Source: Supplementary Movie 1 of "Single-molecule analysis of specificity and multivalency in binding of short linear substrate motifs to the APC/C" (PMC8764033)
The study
The authors develop a single-molecule off-rate assay for interactions between short substrate motifs (degrons) and the ubiquitin ligase APC/C or its activator subunits. There are no cells here: purified proteins are held by antibodies on a passivated glass coverslip.

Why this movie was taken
It is part of setting up the assay. The glass carries the substrate-binding WD40 domain of budding yeast Cdh1, an APC/C activator, tagged with GFP. A peptide carrying the D box degron of the yeast protein Hsl1, labelled with the red dye Cy5, is in solution above it (100 pM). Imaging is by TIRF microscopy, which lights only a thin layer at the glass. The single grey panel should be the Cy5 channel, so signal reports peptide, not Cdh1. Oxygen scavengers limit bleaching. There are 100 frames of 300 × 300 pixels, 100 ms apart, about 10 s in all, played in real time. No clock or scale bar is shown.

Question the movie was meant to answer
Does the labelled peptide interact with the immobilised Cdh1 domain, and if so, where and for how long does signal last at each position?

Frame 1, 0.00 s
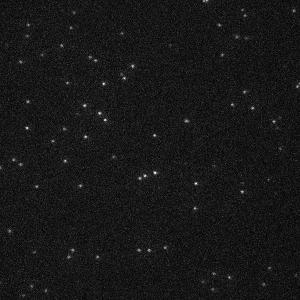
The WD40 domain of Cdh1 is a substrate receptor: in the cell it docks short degrons and holds proteins on the APC/C long enough to be ubiquitinated. From structural work, the D box, an extended RxxL-type motif, lies in a groove on the side of the WD40 propeller, and in the full APC/C the Apc10 subunit helps hold it. Here Cdh1 stands alone, tethered by antibody, so the assay probes the bare degron-receptor contact. Single degrons generally bind weakly and reversibly; Hsl1's is known as a strong one.

Peptide free in solution diffuses far too fast to form a spot within a frame of about 100 ms, so only peptide held at the glass appears as a point. Roughly 60-70 such points are scattered across the surface, so many peptides are already held as recording starts, probably with binding and release near balance. Most points are probably single Cy5 peptides on separate Cdh1 domains; fainter ones may have been bound for only part of the exposure or lie in weaker illumination. Empty Cdh1 is invisible in this channel. One frame cannot separate specific binding from peptide stuck to glass, nor give lifetimes; those need spots followed through time.

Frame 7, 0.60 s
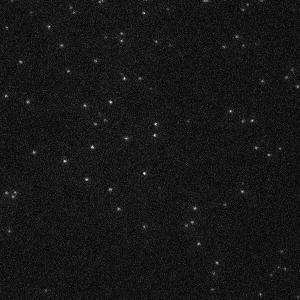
Hsl1 D box peptides are exchanging rapidly on the surface: roughly two-thirds of those held at the start are gone 0.6 s later, while others have landed at new positions, so the total dips from about 70 to 60 and returns to about 70. That supports the earlier guess that arrivals and losses are nearly balanced. Individual peptides appear abruptly, stay put and vanish, as expected for capture and release at a fixed site rather than sliding along the glass.

In the central trio, one peptide fades by 0.2 s and the other two are lost between 0.3 and 0.4 s. A neighbouring pair lasts to 0.5 s and is now dim, perhaps because release came partway through the exposure. About a third of the original positions still carry signal, so dwell times vary widely, as random dissociation would give; some could be rebinding.

Bleaching or blinking could cause some losses, and without a Cdh1-free control some contacts may be nonspecific.

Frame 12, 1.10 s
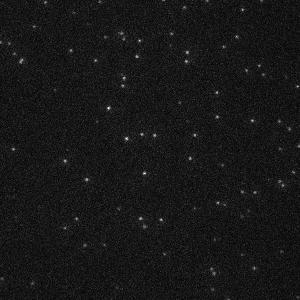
Hsl1 D box peptides keep turning over at about the same pace: roughly a third to two-fifths of those bound at 0.6 s still give signal half a second later, while arrivals, at about 140 per second over the field, bring the total from 70 down to about 60 and back above 70. From one exposure to the next, about four-fifths of the points survive. Similar fractional losses in both intervals fit random release with an apparent mean dwell of about 0.3-0.5 s, though bleaching may shorten it.

One peptide makes a complete visit high in the field toward the right edge, landing at 0.7 s and gone at 1.0 s. At the centre, by contrast, a peptide lands between two already bound and all three are still held at 1.1 s. A cluster of three near one edge empties singly between 0.8 and 1.1 s, as independent contacts would.

At 0.7 s one peptide's signal is fading as another appears a short distance away, which then persists to 1.1 s. These are probably unrelated molecules whose partial exposures coincide, although a single peptide released and recaptured nearby cannot be excluded.

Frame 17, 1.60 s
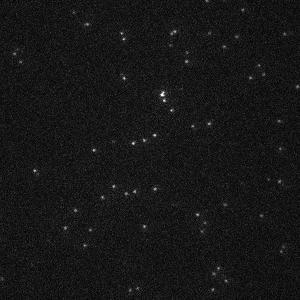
Hsl1 D box peptides keep exchanging at much the same rate: roughly a third of the positions occupied at 1.1 s still carry signal, while the total eases from above 70 to about 60. Locally, chance shows. The centre nearly empties by 1.3 s, leaving one peptide that has now been held without a gap since recording began, far longer than most visits. Two more then settle beside it by 1.5 s, while a group of five builds up below between 1.4 and 1.6 s. Several of these are faint at first and stronger a frame later, as expected when capture occurs partway through an exposure.

Above the centre, a peptide that landed around 1.3 s is joined at 1.6 s by at least one other, almost on top of it. The added signal probably comes from several peptides on closely spaced Cdh1 domains, although a peptide aggregate is possible.

Survivors are commoner toward the periphery. This may be chance, or faster bleaching under stronger central illumination, which would make apparent dwells too short.

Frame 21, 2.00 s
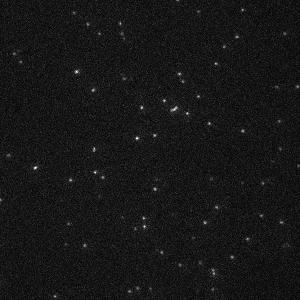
Hsl1 D box peptides continue to bind and release near balance: close to half of the positions occupied at 1.6 s still carry signal 0.4 s later, and the total rises from about 60 to 65-70. That retention is a little higher than before, but within chance for so few molecules.

The crowded site above the centre weakens at 1.7 s, holds a single faint peptide at 1.8 s and is empty by 1.9 s. This favours several peptides leaving independently over an aggregate detaching whole, although an aggregate bleaching stepwise could look similar. The peptide beside it stays throughout. A little below, a lone peptide gains a close neighbour by 1.8 s, and the patch elongates by 2.0 s, probably as another arrives.

Of the lower group of five, only one position remains occupied by 1.9 s. On the far left, a peptide is replaced by 1.8 s at a slightly displaced point, more likely a new capture than movement. Above and left of the centre, a point lit since recording began drops at 1.9 s to about half its strength and stays there, as expected if one of two dyes was lost while the other remained.

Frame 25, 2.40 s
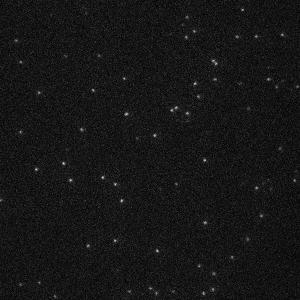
Hsl1 D box peptides keep trading places on Cdh1 at the same pace: about a third of the positions occupied at 2.0 s still give signal at 2.4 s, with about 60 in total. About eight clear positions have been lit ever since 0.00 s. Visits as brief as most of those seen should have left essentially none, so these are probably a separate, long-held minority.

The elongated patch above the centre resolves into two fixed points by 2.3 s as the signal between them drops. This supports closely spaced peptides and hints that a third left. Below and to the left, one peptide makes a full visit, landing by 2.1 s and gone by 2.4 s, while a neighbour lands at 2.3 s and stays.

On the far left, a strong signal is gone at 2.1 s, and another appears slightly displaced at 2.2 s. The empty frame points to release and a new capture rather than sliding.

One bright central peptide dims at 2.1 s yet remains faintly visible through 2.4 s. Release partway through one exposure cannot explain that; a dim Cy5 state or brief repeated binding might, so signal loss is not always unbinding.

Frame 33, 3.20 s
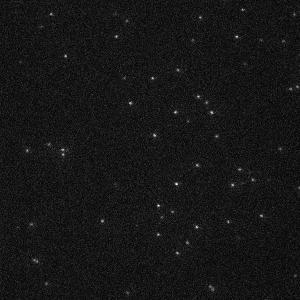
Hsl1 D box peptides keep exchanging on Cdh1, and 0.8 s later just under a fifth of the 2.4 s positions still give signal, while the total slips from about 60-65 to 55. Much of that remnant is the minority lit since recording began, with eight clear positions still present. The rest therefore turn over faster than the raw retention suggests, with an apparent mean dwell nearer a third of a second.

Individual peptides differ widely. A central one, faint at 2.4 s, is strong at 2.5 s and stays to 3.2 s, as expected for capture partway through an exposure. Another, to its upper right, dims at 2.7 s and is gone by 2.8 s.

Arrivals also come in local groups. Right of centre, about four peptides gather between 2.7 and 2.9 s, leaving one at that site by 3.2 s; a group toward the upper left peaks at 2.8 s and thins; and at 3.2 s four appear together on the far left. Because the groups form in different places, fixed Cdh1-rich patches explain them poorly. Chance placement of so many arrivals is the likeliest explanation.

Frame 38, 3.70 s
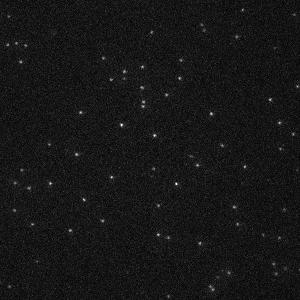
Hsl1 D box peptides continue to bind and leave Cdh1 at a similar pace: just under a third of the positions occupied at 3.2 s still give signal at 3.7 s, as expected if most visits average about a third of a second and a few positions never change. The total dips to about 50 mid-interval, then reaches almost 70, probably a chance swing around balance.

The far-left group empties piecemeal, leaving one of its four peptides by 3.5 s, so any burst of arrivals did not make a lasting cluster. Above the centre, a new group builds over several frames as peptides settle between 3.3 and 3.7 s, which argues against a preformed aggregate landing.

To its right, one peptide's signal weakens at 3.5 s and returns slightly displaced at 3.6 s, more likely capture on a neighbouring Cdh1 than sliding. By contrast, a central peptide dims at 3.6 s and recovers at exactly the same point, consistent with Cy5 blinking or quick rebinding. Had it gone fully dark, such a gap would have split one visit into two apparent dwells.

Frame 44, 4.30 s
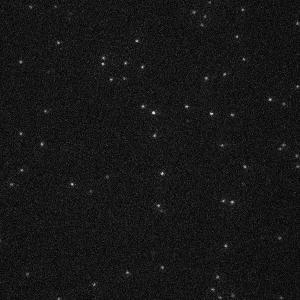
Hsl1 D box peptides keep exchanging on Cdh1 with no sign of a changed release rate: about 30% of the positions occupied at 3.7 s still carry signal 0.6 s later, close to the quarter expected for a mean dwell of about a third of a second plus a small fixed minority. The total slips back from about 70 to 55, as expected if the earlier rise was a chance swing.

Near the centre, one peptide stays bound throughout while another lands almost touching it, faint at 3.8 s, strong through 4.0 s and gone by 4.1 s. The persistent one has been lit without a gap since recording began, so it probably belongs to the long-held minority and its neighbour to the fast-exchanging majority. Two such different lifetimes almost side by side argue against a broad local surface effect. The group above the centre also thins singly, losing peptides by 3.9, 4.0 and 4.1 s while others remain.

Survival in the central region is about a third, similar to the whole field. This weakens the earlier idea that stronger central illumination shortens dwells, though uniform bleaching remains possible.

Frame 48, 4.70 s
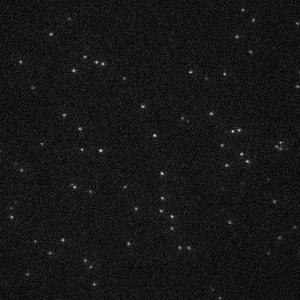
Hsl1 D box peptides keep exchanging on Cdh1 near balance: about two-fifths of the positions occupied at 4.3 s still carry signal 0.4 s later, about what a mean dwell of a third of a second plus the fixed minority would leave, while the total recovers from about 55 to 65.

Short visits stand out. Beside a long-held peptide below the centre, another appears almost touching it at 4.6 s and is gone at 4.7 s. Farther right, one signal is faint at 4.4 s, strong at 4.5 s and faint again at 4.6 s, as expected if capture and release each fell partway through an exposure. Random release with this mean would end about a quarter of visits within 0.1 s, so some contacts are probably missed or caught only faintly.

The strongest central peptide dims at 4.5 s and is gone by 4.6 s, while its neighbour stays. Right of centre, five peptides settle between 4.4 and 4.7 s around one already bound, again arriving over several frames rather than as a preformed aggregate.

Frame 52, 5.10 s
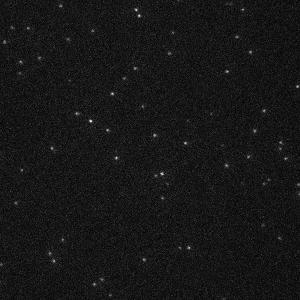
Hsl1 D box peptides are still being captured and released by Cdh1. About a third of the positions occupied at 4.7 s still give signal at 5.1 s, close to what visits averaging a third of a second and a small fixed minority predict. The total eases from about 65 to 55. One of the long-held positions, near the lower edge and lit since recording began, goes dark at 4.8 s.

Left of and above the centre, local occupancy turns over almost completely. A trio of peptides is lost by 4.9 s and a lower pair fades at 4.9 s and is gone by 5.0 s. One strong peptide then stands nearly alone, and by 5.1 s others have settled around it. Empty sites were therefore probably always available there, simply unseen.

The group right of centre thins stepwise, leaving one clear peptide and one faint signal, again arguing against an aggregate. Below the centre, one peptide holds throughout; a close neighbour is strong at 4.9 s, then weak by 5.1 s, while those beneath mostly leave. Such unequal dwells fit independent release, though Cy5 bleaching could end some signals.

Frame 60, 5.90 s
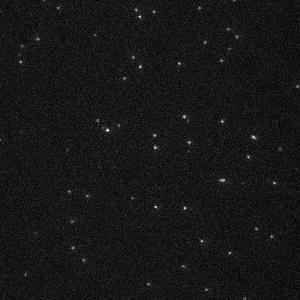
Hsl1 D box peptides continue to bind and leave Cdh1. About 10 of nearly 60 positions occupied at 5.1 s still carry signal 0.8 s later, and over half of those are the long-held minority, so nearly all the rest have exchanged. The total slips to about 50. Near the top right, a position lit since recording began weakens at 5.4 s and is dark by 5.5 s, so even long-held signals can end abruptly, by release or bleaching.

Below the centre, three peptides are held close together by 5.2 s. One is lost by 5.6 s, another by 5.8 s and the last, already faint, by 5.9 s, as independent release (or bleaching) would give. Above them, one peptide makes a full visit, landing by 5.2 s and gone by 5.5 s, while two others nearby stay throughout.

Signal at an old position need not mean an unbroken visit. Near the top edge, one of a pair disappears at 5.6 s and signal returns almost at the same point, through blinking, rebinding or a new capture. Right of centre, a peptide fading at 5.6 s is replaced by 5.8 s at a clearly displaced point, probably a new capture on neighbouring Cdh1.

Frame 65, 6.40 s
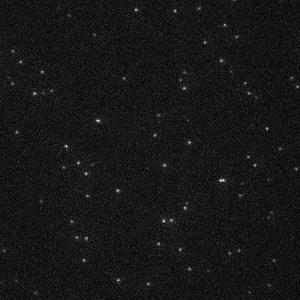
Hsl1 D box peptides keep exchanging on Cdh1, but captures now outrun losses: the total climbs from about 50 to just over 70 in 0.5 s. About two-fifths of the positions occupied at 5.9 s still carry signal, somewhat above what a mean dwell of a third of a second plus the fixed minority predicts. The rise thus partly reflects fewer departures than average, probably a chance swing.

Close neighbours again behave independently. Left of centre, a bright peptide dims at 6.0 s and is gone by 6.1 s, while the faint one beside it strengthens and remains. Below them, three peptides settle between 6.1 and 6.2 s; one is almost lost by 6.4 s. Right of centre, two nearly touching peptides hold throughout, so long contacts occur alongside a two-frame visit nearer the centre, from 6.2 to 6.3 s.

Below centre, a pair lands by 6.1 s; one member nearly disappears at 6.3 s and returns at the same point at 6.4 s, while its partner stays. Cy5 blinking or fast rebinding could explain this, so a single dark frame is weak evidence of final release.

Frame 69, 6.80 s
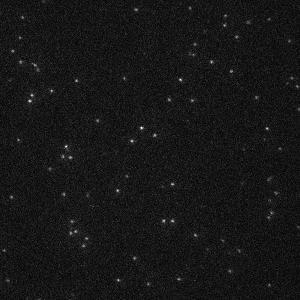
Hsl1 D box peptides keep exchanging on Cdh1 at the higher occupancy: a little over two-fifths of the positions occupied at 6.4 s give signal at 6.8 s, slightly above the retention expected for a mean dwell of a third of a second plus the fixed minority, and the total holds at about 70-75.

The two nearly touching peptides right of centre, long held, leave one after the other, one by 6.6 s and the second by 6.7 s, so even prolonged neighbouring contacts end independently. Near the centre, the position lit since recording began stays throughout while a second peptide lands by 6.5 s and a third is faint at 6.6 s and strong at 6.7 s, as partial-exposure capture would give.

The pair below centre shows a limit of comparing endpoints. Its right member fades at 6.5 s while another peptide lands against the left one; by 6.8 s that newcomer is gone and signal is strong again almost at the right member's old position. Rebinding, blinking or a new capture could explain this, so some apparent survivors are not unbroken visits, and endpoint comparison slightly overstates dwell.

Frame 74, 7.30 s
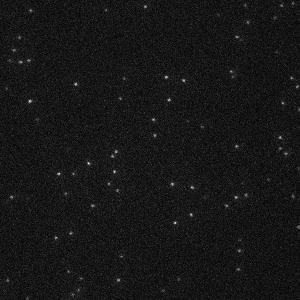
Hsl1 D box peptides keep exchanging on Cdh1 near balance: just under a third of the positions occupied at 6.8 s still carry signal 0.5 s later, matching a mean dwell of about a third of a second plus the fixed minority. The total is about 70 at both ends, dipping to about 60 at 7.1 s.

The pair below centre shows how handovers between nearby receptors can mimic movement. Its left member weakens at 6.9 s and is gone by 7.0 s, when a new peptide lands just beyond the right one. Both are visible through 7.1 s, then only the newcomer remains. Because the two signals overlap in time, this is separate capture and loss, probably on neighbouring Cdh1 domains, not sliding.

Left of centre, peptides settle between 7.0 and 7.2 s above one held throughout; one newcomer shows only at 7.2 s, while another beside it strengthens at 7.3 s. Meanwhile the lower-left group of five thins over several frames to a single peptide, again fitting independent release, with bleaching a possible contributor.

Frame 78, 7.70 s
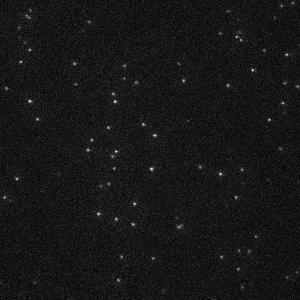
Hsl1 D box peptides keep exchanging on Cdh1 at a steady pace: somewhat over a third of the positions occupied at 7.3 s still carry signal 0.4 s later, as a mean dwell of about a third of a second plus the fixed minority predicts, with the total steady at about 70.

Contrasting dwells again occur side by side. Left of centre, two nearly touching peptides hold throughout. Below them, one peptide is faint at 7.4 s, then strong and still bound at 7.7 s, while a neighbour beneath it shows only at 7.5 s, a visit near the assay's time limit.

Above the long-held pair, two peptides land by 7.4 s. The right one weakens at 7.5 s as a third appears faintly nearby, strengthening by 7.6 s; their overlap again indicates separate captures. Less clearly, a fading peptide below the pair gives way at 7.7 s to signal slightly displaced, without an empty frame. New capture on a neighbouring Cdh1 is likeliest, but a local hop or movement of the tether cannot be excluded.

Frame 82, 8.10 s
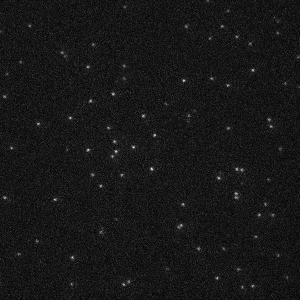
Hsl1 D box peptides keep exchanging on Cdh1 while occupancy climbs: about two-fifths of the positions occupied at 7.7 s still give signal 0.4 s later, much as before, but captures are frequent, roughly 200 per second over the field, and the total rises from about 70 to nearly 80. Release has not visibly slowed, so this is more capture, by chance or because more peptide reaches the glass.

Right of centre, two peptides land beside one already bound at 7.8 s, and the three stay together through 8.0 s. The original is then lost with one newcomer, leaving the other slightly displaced. The endpoints alone would suggest a short slide, but the overlap shows separate captures, which makes the same explanation likelier for the ambiguous handover at 7.7 s.

Left of centre, the nearly touching pair is still held, now for at least 0.8 s. Above it a third peptide is faint at 7.8 s, then strong and still bound at 8.1 s. Below, one bright peptide fades at 8.0 s and is gone at 8.1 s, as release or Cy5 bleaching partway through an exposure would give. At the right edge, a position lit since recording began goes dark by 7.9 s.

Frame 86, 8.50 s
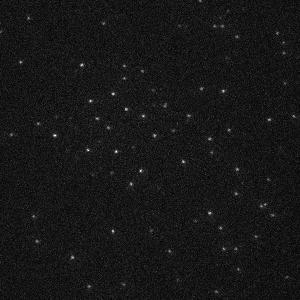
Hsl1 D box peptides keep exchanging on Cdh1: a little over two-fifths of the positions occupied at 8.1 s still give signal 0.4 s later, while the total falls from nearly 80 to just over 60 at 8.4 s and is just under 70 at 8.5 s.

The long-held pair left of centre finally splits. Its lower member is almost lost by 8.2 s and the third peptide above weakens at 8.3 s and is gone by 8.4 s, but the remaining one is still bound, now for about 1.5 s unless rebinding went unseen. With a mean dwell of about a third of a second, only a percent or so of visits should last that long, but with well over 100 captures each second a few are expected. This visit alone does not require a tight-binding state; the positions lit since 0.00 s are much harder to explain that way.

At the centre, a peptide lands faintly beside a bound one at 8.3 s; both are strong at 8.4 s, and only the newcomer remains at 8.5 s, again separate captures rather than sliding. Nearby, another shows clearly only at 8.4 s. Below centre, two nearly touching peptides leave in turn, by 8.3 and 8.4 s.

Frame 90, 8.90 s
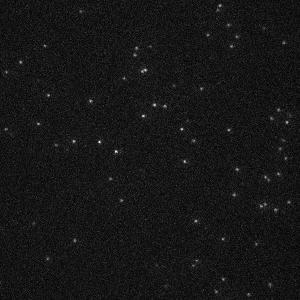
Hsl1 D box peptides keep exchanging on Cdh1, with losses briefly ahead: about a quarter of the positions occupied at 8.5 s still give signal 0.4 s later, the lowest for such an interval but roughly within chance, and the total dips from almost 70 to the high 50s before recovering to about 63.

The main single event is at the centre. The peptide that has been lit without a gap since recording began dims at 8.7 s and is dark from 8.8 s, a single loss after 8.7 s at steady strength. It was probably one Cy5. If so, that dye outlasted typical visits more than twentyfold, which suggests that bleaching ends few of the short ones.

Left of centre, a loose group of four empties over successive frames, with losses by 8.7, 8.8 and 8.9 s, while a peptide below them stays throughout. Just below centre, four neighbours all disappear between 8.8 and 8.9 s, although they had arrived at different times. In a field this busy that is probably coincidence; one shared release event is unlikely because other peptides remain nearby. Toward the right edge, peptides gather piecemeal. There, one fades at 8.6 s, and after an empty frame signal returns slightly displaced, favouring a new capture over sliding.

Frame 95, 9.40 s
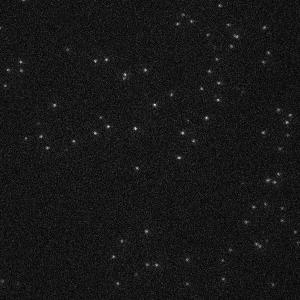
Hsl1 D box peptides keep exchanging on Cdh1 near balance: about a third of the positions occupied at 8.9 s still carry signal 0.5 s later, matching a mean dwell of about a third of a second plus the few fixed positions, while the total recovers from about 63 to above 70.

Above the centre, the almost touching pair loses its left member by 9.1 s. The right one stays bound throughout while a peptide below it is held at 9.1-9.2 s and another above it shows only at 9.2 s, so very different dwells again occur within one small neighbourhood. A central peptide also holds throughout, as two neighbours leave by 9.2 s.

Lower right of centre, a peptide weakens at 9.1 s and signal is clearly displaced at 9.2 s, with neither overlap nor an empty frame. Release and capture on another Cdh1 is likeliest, but a local hop cannot be excluded. Nearby, another fades at 9.0 s and signal returns only at 9.3 s, displaced, which better supports a new capture.

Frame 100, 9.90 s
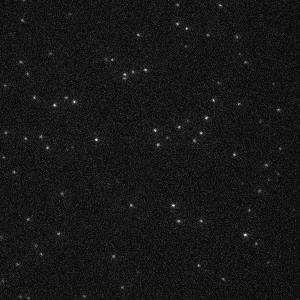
Hsl1 D box peptides keep exchanging on Cdh1 near balance to the end of the recording: about a third of the positions occupied at 9.4 s still give signal at 9.9 s, again near what a mean dwell of a third of a second plus the fixed minority predicts, with about 70-75 in total. Four clear positions have been lit from the first frame to the last.

Left of centre, a second peptide lands almost touching a bound one by 9.6 s; the two overlap through 9.8 s, and only the newcomer remains at 9.9 s, so this is separate capture rather than sliding. A central peptide is gone by 9.7 s, just as two others land nearby and stay. The lower left, nearly empty at 9.4 s, fills piecemeal, while much of the lower-right group leaves, so receptors were probably available in both regions.

Sustained occupancy over 10 s suggests that Cdh1 stays competent and peptide is not depleted. Because fresh peptides replace bleached ones, it does not exclude bleaching. However, peptides near the centre glow about 1.6 times as strongly as those at the margins, yet their visits are no shorter, so bleaching is probably minor. A Cdh1-free surface would test specificity.

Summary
The Cdh1 WD40 domain is a receptor that docks short D box degrons. Here, Hsl1 D box peptide reaching the surface from solution gives fixed points of Cy5 signal that appear and vanish, as expected for capture and release. About 70 points were present at 0.00 s, and totals then wandered between about 45 and 80, averaging 64 and slightly higher after 6 s, as roughly 150 peptides landed each second. Arrivals and losses were thus near balance. Most positions changed within half a second and many visits lasted only one to a few frames, while a few percent exceeded a second (one left of centre, from 7.0 to 9.3 s). Overlapping neighbours, as at 7.0-7.1 and 8.0 s, showed that some apparent steps were separate captures.

There are two populations. The exchanging majority has an apparent mean dwell of about 0.3-0.4 s. About eight clear positions lit at the start stayed lit for over 4 s. Four of these went dark, at about 4.8, 5.5, 7.9 and 8.8 s (the last at the centre), and four stayed lit to 9.90 s.

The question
Largely answered. Peptide is repeatedly held at the surface, scattered across the whole field, with complete visits such as 0.7-1.0 s toward the upper right and 5.2-5.4 s just above the centre. Most signals last from about 0.1 s to somewhat over a second, and a few for many seconds. The movie alone cannot prove specificity, because Cdh1 is not seen. The companion movie with a mutant D box (Supplementary Movie 2) supports it: only about ten points are visible at a time, most of them fixed for seconds, with roughly 20 short visits of at least two frames in 10 s against more than 1,000 here. Illumination and display differ between the two, so the ratio is approximate, but most of the fast exchange evidently depends on the D box. Signal lifetime is still not exactly binding time: bleaching, blinking, rebinding and 100 ms sampling all affect it.

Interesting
1. The persistent minority is probably not ordinary D box binding, because the mutant peptide leaves a similar number of fixed points. Peptide stuck to glass or fluorescent impurities are the likeliest sources; unusually tight complexes are not excluded. Surfaces lacking Cdh1 or peptide would separate these. If the central one was a single Cy5, its 8.7 s life shows that bleaching is slow. Visits are also no shorter where illumination is about 1.6 times stronger, so most short signals probably end by release.

2. Some signals dim and recover at the same point (3.6-3.7 s, 6.3-6.4 s). Only about 1% of losses were followed by signal at the same point within a few frames, so blinking or recapture by the same Cdh1 scarcely alters the mean dwell. New signals a very short distance away also follow losses slightly more often than chance, so rare local recapture is possible, though unresolved neighbours could mimic it. Faster imaging and varied peptide concentration and laser power would help.

3. Captures show no clear preference for particular spots: new visits fell near earlier sites about as often as random placement predicts, and close pairs were not clearly commoner than chance. Active Cdh1 is therefore probably spread fairly evenly, with far more receptors than peptides. Mapping Cdh1-GFP would test it.

